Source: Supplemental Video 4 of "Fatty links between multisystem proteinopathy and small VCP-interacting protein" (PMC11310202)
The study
The authors work in cultured cells on VCP, an ATPase mutated in multisystem proteinopathy, and SVIP, a small partner protein that binds it. SVIP has predicted sites for fatty acid attachment at its N-terminus: glycine 2 (myristoylation) and cysteines 4 and 7 (palmitoylation). They mutate these sites and examine where the two proteins are found in the cell.

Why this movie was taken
It is one of a set of live recordings comparing cells given normal VCP with either normal SVIP or a site mutant. Here human HEK293T cells were transfected with wild-type VCP-GFP and G2A-SVIP-mCherry, in which glycine 2 is replaced by alanine. This file is a single panel showing the green channel only, so green reports VCP-GFP; the mCherry-tagged SVIP is not shown. Live confocal imaging; 10 frames; the frame interval is not given and no clock is printed. Scale bar 10 µm.

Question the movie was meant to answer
How is VCP-GFP distributed within living cells when it is co-expressed with G2A-SVIP, and does that distribution change over time?

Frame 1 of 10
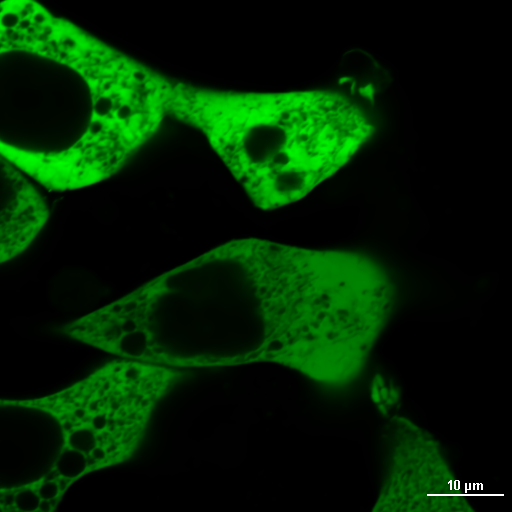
VCP is a hexameric ATPase that uses ATP to pull ubiquitinated proteins out of membranes and complexes, and its partners determine where it works. SVIP binds VCP's N-terminal domain and, with an N-terminal lipid, can sit on membranes and bring VCP there. In G2A-SVIP the glycine that accepts myristate is gone, so the movie asks where VCP goes when its partner has probably lost much of its membrane grip.

Here VCP-GFP fills the cytosol. It appears largely excluded from the big oval nuclei, although in many cells VCP is also nuclear. Why is unclear from this channel: SVIP binding could hold it in the cytoplasm, or the large tagged hexamers may enter poorly.

Organelles show as gaps in this soluble pool. The fine thread-like gaps are probably mitochondria and ER, and the round ones vacuoles or large vesicles, none with an obvious VCP-rich rim. The even lobes of the central cell are probably cytoplasm with few organelles. SVIP overexpression has been reported to vacuolate cells, but without a control I cannot assign the vacuoles to G2A-SVIP. Brightness differs between cells, as expected from uneven transfection; the bright fragments beside two cells are probably thin protrusions rather than VCP aggregates.

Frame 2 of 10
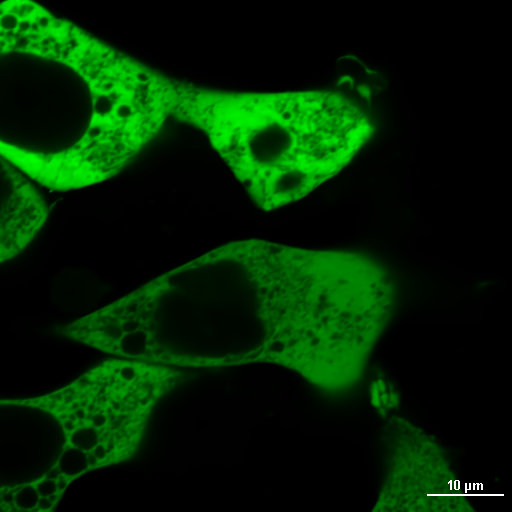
VCP-GFP stays a soluble cytosolic pool while the organelles move through it. In the bright wedge-shaped cell, the large rounded compartment shifts by about a micrometre and the small vesicle-like gap touching it is no longer there. VCP now fills that spot, as a freely diffusing protein would. The vesicle may have moved, left the optical section or fused; the large compartment has not clearly grown, so fusion is not supported. The fine gaps among the organelles have also rearranged, probably through transport along microtubules and remodelling of ER and mitochondria, so VCP's mesh-like pattern need not mean membrane binding.

The lower organelle-poor lobe of the central cell bulges slightly farther outward, carrying VCP with it. The thin structures beside the wedge-shaped cell change shape, which favours flexible protrusions over fixed aggregates. VCP remains low in the nuclei and forms no new puncta or vacuole rims, so its overall distribution has not changed.

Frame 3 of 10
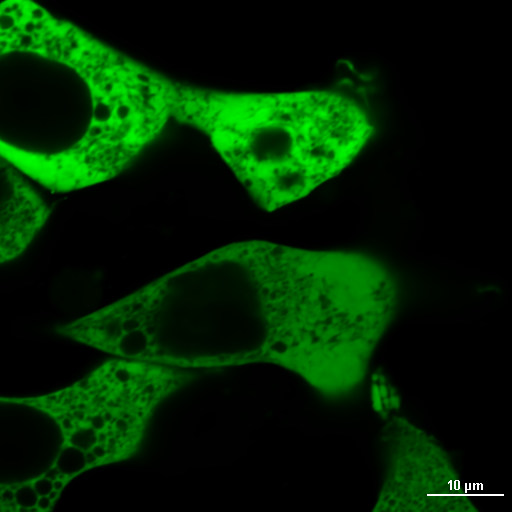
The cytoplasm keeps churning around a soluble VCP pool. In the bright wedge, the lower large compartment shrinks to a blurred patch and the upper one loses its sharp lower edge, with VCP signal occupying the vacated space. Both have probably tilted or slid partly out of the optical section; collapse is possible, but neither leaves a VCP-rich rim or punctum, so nothing suggests VCP being recruited to a damaged membrane. The round vacuoles beside the neighbouring nucleus persist, so vacuoles are not being lost generally.

The wedge meets that neighbour at a neck of similarly bright cytoplasm and shows no clear nucleus, which might suggest one shared cell. The companion mCherry recording of this field argues against it: the SVIP-to-VCP signal ratio drops by about 15% across the neck. One mixed cytosol should not hold such a step, so these are probably two touching cells, with the wedge's nucleus outside this plane.

In the central cell, organelles have cleared further from the lower lobe, leaving VCP more uniform there. This fits organelle exclusion, perhaps by cortical actin, rather than VCP accumulation. Nuclei stay VCP-poor.

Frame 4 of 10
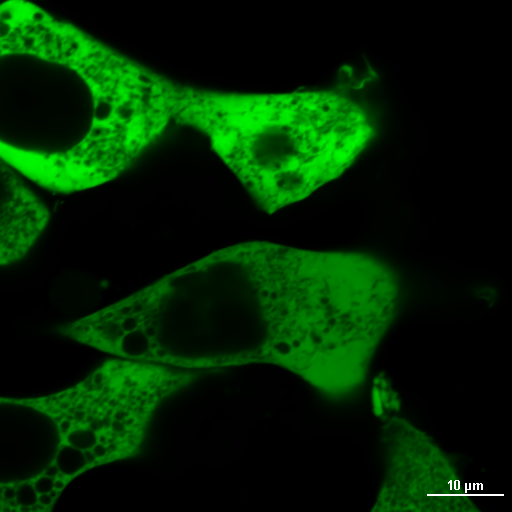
VCP-GFP still behaves as a soluble pool that flows around moving organelles. In the bright wedge, both large compartments now fill with haze: the lower one becomes fainter and mottled, and the upper one brightens inside while its edge softens. Interior and edge change together, as expected if the section now cuts their sloping caps, so the haze is more likely VCP above or below them than VCP entering them. Neither has recovered yet, so collapse cannot be excluded. One of the two vacuoles beside the neighbouring nucleus also loses its crisp edge while its larger partner stays clear, so a vacuole can slip from this plane without the whole field losing focus.

In the central cell the fine gaps rearrange, but both organelle-poor lobes keep their even VCP signal. The thin structures above the wedge bend into new loops, again like flexible protrusions. No VCP-rich rims appear, and nuclei stay VCP-poor, consistent with mostly unbound VCP, although a small membrane-bound fraction could be hidden beneath the bright cytosol.

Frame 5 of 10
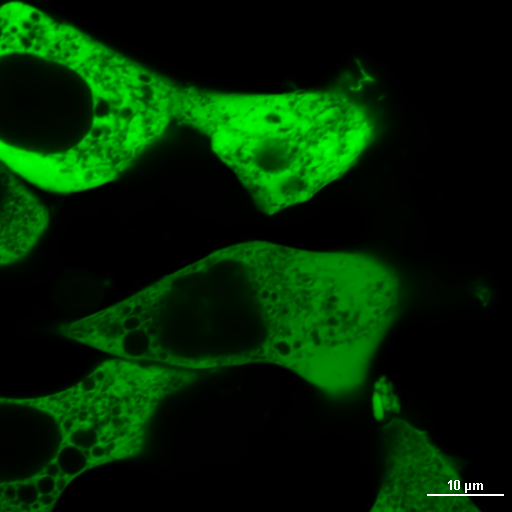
VCP-GFP keeps redistributing passively as organelles move through the cytosol. In the bright wedge, a sharp-edged oval organelle about 2 µm long appears in a part of the upper cytoplasm that was nearly even before. It was probably carried in: the companion mCherry recording shows that it holds SVIP tag, and an mCherry-bearing body lay about 3–4 µm away one frame earlier. Formation on the spot is less likely, although the unknown interval leaves that open. VCP-GFP is low inside it but does not ring its edge, so this membrane shows no visible recruitment.

The upper large compartment regains a crisper lower edge while its upper side stays hazy, as a tilting or sliding body would. The lowest one remains faint and blurred. The upper one's partial recovery favours movement over collapse, but the lower one has not yet reversed. Vesicles also shift in the lower vacuolated cell, while its largest vacuoles persist.

In the central cell, the gaps between the lobes rearrange, but the lobes themselves remain even. Nuclei stay VCP-poor and no puncta form, so the distribution at the scale of the cell is stable.

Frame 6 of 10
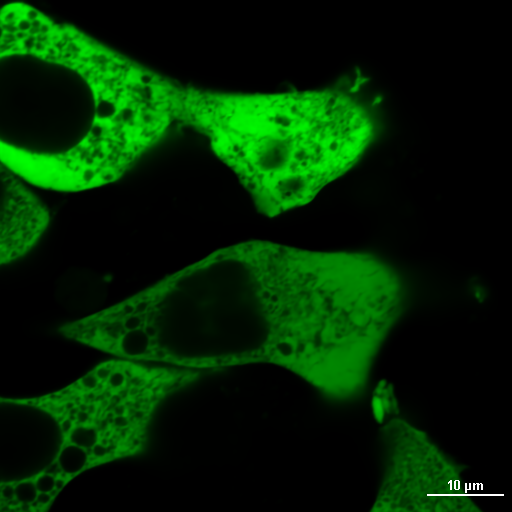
VCP-GFP still fills whatever cytosol the organelles leave free, and the mixture of organelles in this plane has changed. Several small round VCP-free gaps now show in the bright wedge, along its left margin and beside the large compartment. Others sharpen near the upper nucleus and near the top of the lower vacuolated cell. New vacuoles could be forming, but the largest ones have not clearly grown and the central cell shows no matching gain. Vesicles moving into the section, perhaps helped by a slight focus shift, are therefore more likely.

The oval organelle that appeared last time now looks two-lobed. It may be two touching vesicles rather than one, or a single organelle that has bent or tilted. Beside it, organelles have cleared from a patch of cytoplasm, and VCP evens out there, as a diffusible protein would.

None of these membranes gains a visible VCP rim, and the nuclei stay VCP-poor.

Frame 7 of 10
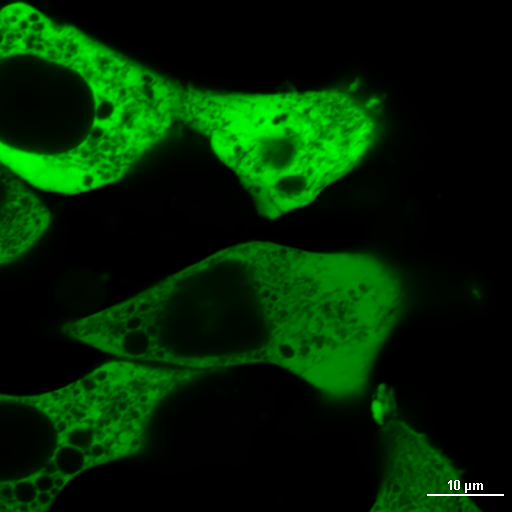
VCP-GFP keeps filling the space between moving organelles, and vesicles now show in cytoplasm that had been nearly free of them. In the central cell, a small cluster of round VCP-free gaps appears in the upper lobe. They were probably carried in along microtubules or from just above or below the section. If cortical actin does exclude organelles there, as I suggested, the barrier is leaky; the lower lobe stays even.

In the bright wedge, the lower large compartment becomes dark and sharply bounded for the first time since it blurred, while the upper one stays hazy. This recovery argues strongly against collapse. The two-lobed organelle keeps both lobes but changes its tilt, so touching vesicles or one constricted organelle both remain possible. Several small gaps seen last time are gone, here and in the lower vacuolated cell, which supports passage through the section over lasting vacuole formation.

Even the sharpest of these boundaries carries no VCP-rich rim, and nuclei stay VCP-poor.

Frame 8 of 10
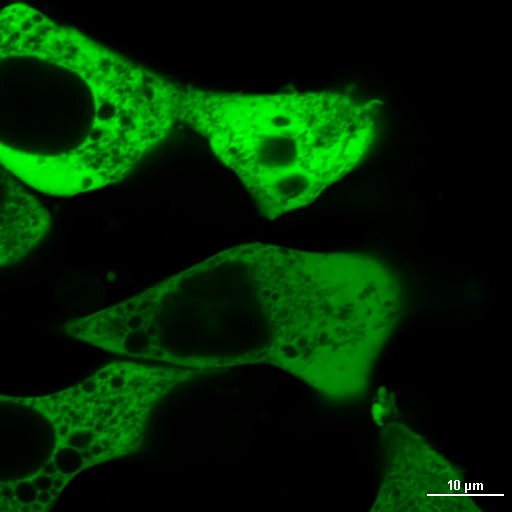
VCP-GFP continues to fill the cytosol around organelles that change position and orientation. In the bright wedge, the upper large compartment, hazy for several frames, turns darker with a crisp, almost squared outline. That supports my reading that the haze was VCP above or below it rather than VCP leaking in. The two-lobed organelle above it again looks like one oval, as when it first appeared. One flexible or tilting organelle now fits better than two touching vesicles, though fusion between frames cannot be excluded.

In the central cell, the vesicle cluster in the upper lobe has probably shifted about 1 µm outward, with its round gaps now drawn into a short chain, and another gap lies close to the cell edge. Vesicles can evidently travel together into this margin, which further weakens the idea of a firm cortical actin barrier. The lower lobe remains mostly even.

The newly sharpened boundaries show no continuous VCP-rich rim, and nuclei stay VCP-poor, so local organelle changes still leave VCP's overall distribution stable.

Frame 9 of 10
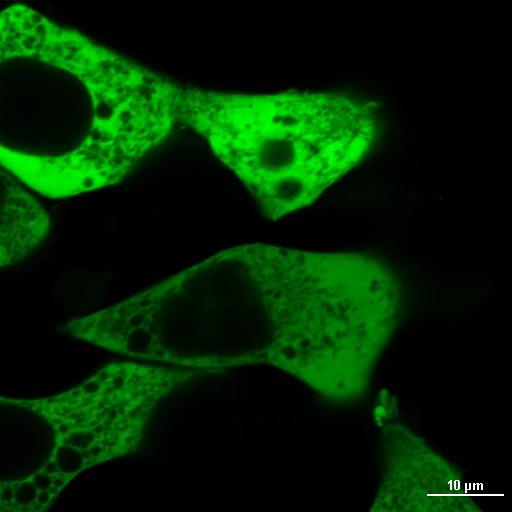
VCP-GFP remains a soluble pool that yields to moving organelles. In the bright wedge, the oval organelle again shows a small round lobe attached to a longer one. This return weakens last note's preference for one flexible organelle: two touching vesicles that rotate through the section fit just as well, and permanent fusion is now unlikely.

The lower large compartment looks smaller and mottled, probably because the section cuts its edge, where cytosol and membrane overlap; VCP entry through a damaged membrane is less likely after its earlier recovery.

In the central cell, the upper lobe's vesicle cluster has moved about another micrometre outward and drawn together. A small round gap also appears near the tip of the lower lobe, so this previously even region admits organelles too. Small vesicles stand out more in the two vacuolated neighbours, but their largest vacuoles have not clearly grown.

The cell at the left border shows a smoother, brighter VCP patch. In the companion recording, mCherry brightens there almost in proportion, so this is probably organelle-poor cytosol rather than selective VCP accumulation. Elsewhere VCP forms no clear rims or puncta, and nuclei stay VCP-poor.

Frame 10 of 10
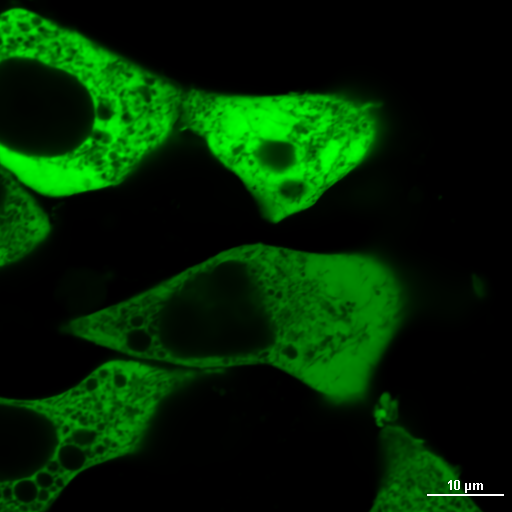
VCP-GFP ends as it began, a mostly soluble cytosolic pool giving way to moving organelles. In the bright wedge, the two-lobed organelle leaves its place and VCP fills it. A fainter gap about 2 µm away holds SVIP tag in the companion mCherry recording, as that organelle does, so it has probably slid there and partly out of the section; whether it is one body or two stays unresolved. The lower large compartment grows a little hazier, while the upper one keeps a dark, crisp outline.

In the central cell, the gap at the lower lobe's tip disappears, one of two vesicles beside the nucleus fades, and the upper lobe's cluster is reduced to a single gap, so these visits are transient. A darker seam now crosses the neck between wedge and neighbour, as expected where two touching cells meet.

Nuclei stay VCP-poor and membranes show no clear VCP rims, so VCP's cell-scale distribution is stable. Companion recordings fit a role for the lost lipid site: G2A-SVIP is itself mostly diffuse in these cells, whereas with normal SVIP, VCP rings several vesicles.

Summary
VCP is an ATPase that extracts ubiquitinated proteins, and its partners help direct where it works. SVIP with an N-terminal lipid can sit on membranes and recruit VCP; G2A-SVIP has lost the myristate site. Throughout frames 1–10 (interval unknown), VCP-GFP behaves mainly as a soluble cytosolic pool, low in the nuclei and moulded around organelles. In frames 1–3 a vesicle leaves its place in the bright wedge and VCP fills it, while the central cell's lower lobe pushes outward, carrying even VCP signal. The wedge's two large compartments grow hazy, the lower one most in frames 4–5 and the upper one in frames 6–7, then recover by frames 7 and 8, probably by moving or tilting through the section. A smaller oval organelle appears in frame 5, looks two-lobed by frame 6 and has left its place by frame 10. In the central cell's upper lobe a vesicle cluster appears in frame 7, moves outward to frame 9 and is nearly gone in frame 10. The largest vacuole of the lower cell persists without growing. Organelles therefore rearrange locally while VCP's cell-scale distribution holds steady.

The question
The movie answers this well for distribution, less for cause. With G2A-SVIP, VCP-GFP is diffuse in the cytosol, largely absent from nuclei, and forms no clear membrane rims or persistent puncta; frames 1, 6 and 10 show the same pattern. Its local texture changes as organelles move (frames 3, 5 and 8), but it shows no lasting relocation. A bright patch in the left-border cell (frames 8–10) is matched by mCherry, so it is probably organelle-poor cytosol. In the companion recordings, G2A-SVIP in these cells is itself mostly diffuse and also enters nuclei, while VCP with normal SVIP marks vesicle rims and puncta. In HeLa cells too, SVIP relocated VCP to membranes but the G2A mutant did not (PMC3164199). This supports the lipid site mattering, but each recording is one field with unmatched expression, and bright cytosol could hide a small membrane-bound fraction.

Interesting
1. VCP-GFP in nuclei is only about a tenth of its cytosolic level in the three cells measured, although endogenous VCP in HeLa cells is also nuclear (PMC3164199). G2A-SVIP-mCherry enters these nuclei without VCP, and nuclei are also VCP-poor with normal SVIP, so the lost lipid site is unlikely to be the cause. The tagged hexamer may enter poorly, or SVIP binding may still retain it. Compare VCP-GFP alone, a non-binding SVIP mutant and endogenous VCP staining.

2. The wedge holds two kinds of compartment. Its two large ones, at their clearest about 5 and 3 µm wide, exclude both VCP-GFP and mCherry. Recognisable nuclei here contain mCherry, so these are probably vacuoles rather than nuclear lobes. The two-lobed organelle and many small gaps instead contain mCherry without matching GFP. They could be lysosomes, where GFP is quenched and mCherry persists (PMC6961211); that identity is a guess. Image lysosome and membrane markers in z-stacks.

3. The central cell's lower lobe extends by nearly 2 µm, about half of it by frame 3, and stays organelle-poor apart from brief visits. The upper lobe's edge also advances. Cortical actin or slow cytoplasmic flow could exclude organelles, though vesicles reaching the margin argue against a firm barrier. The extension is fairly certain, its mechanism speculative. Image actin and mitochondria, then disrupt actin.

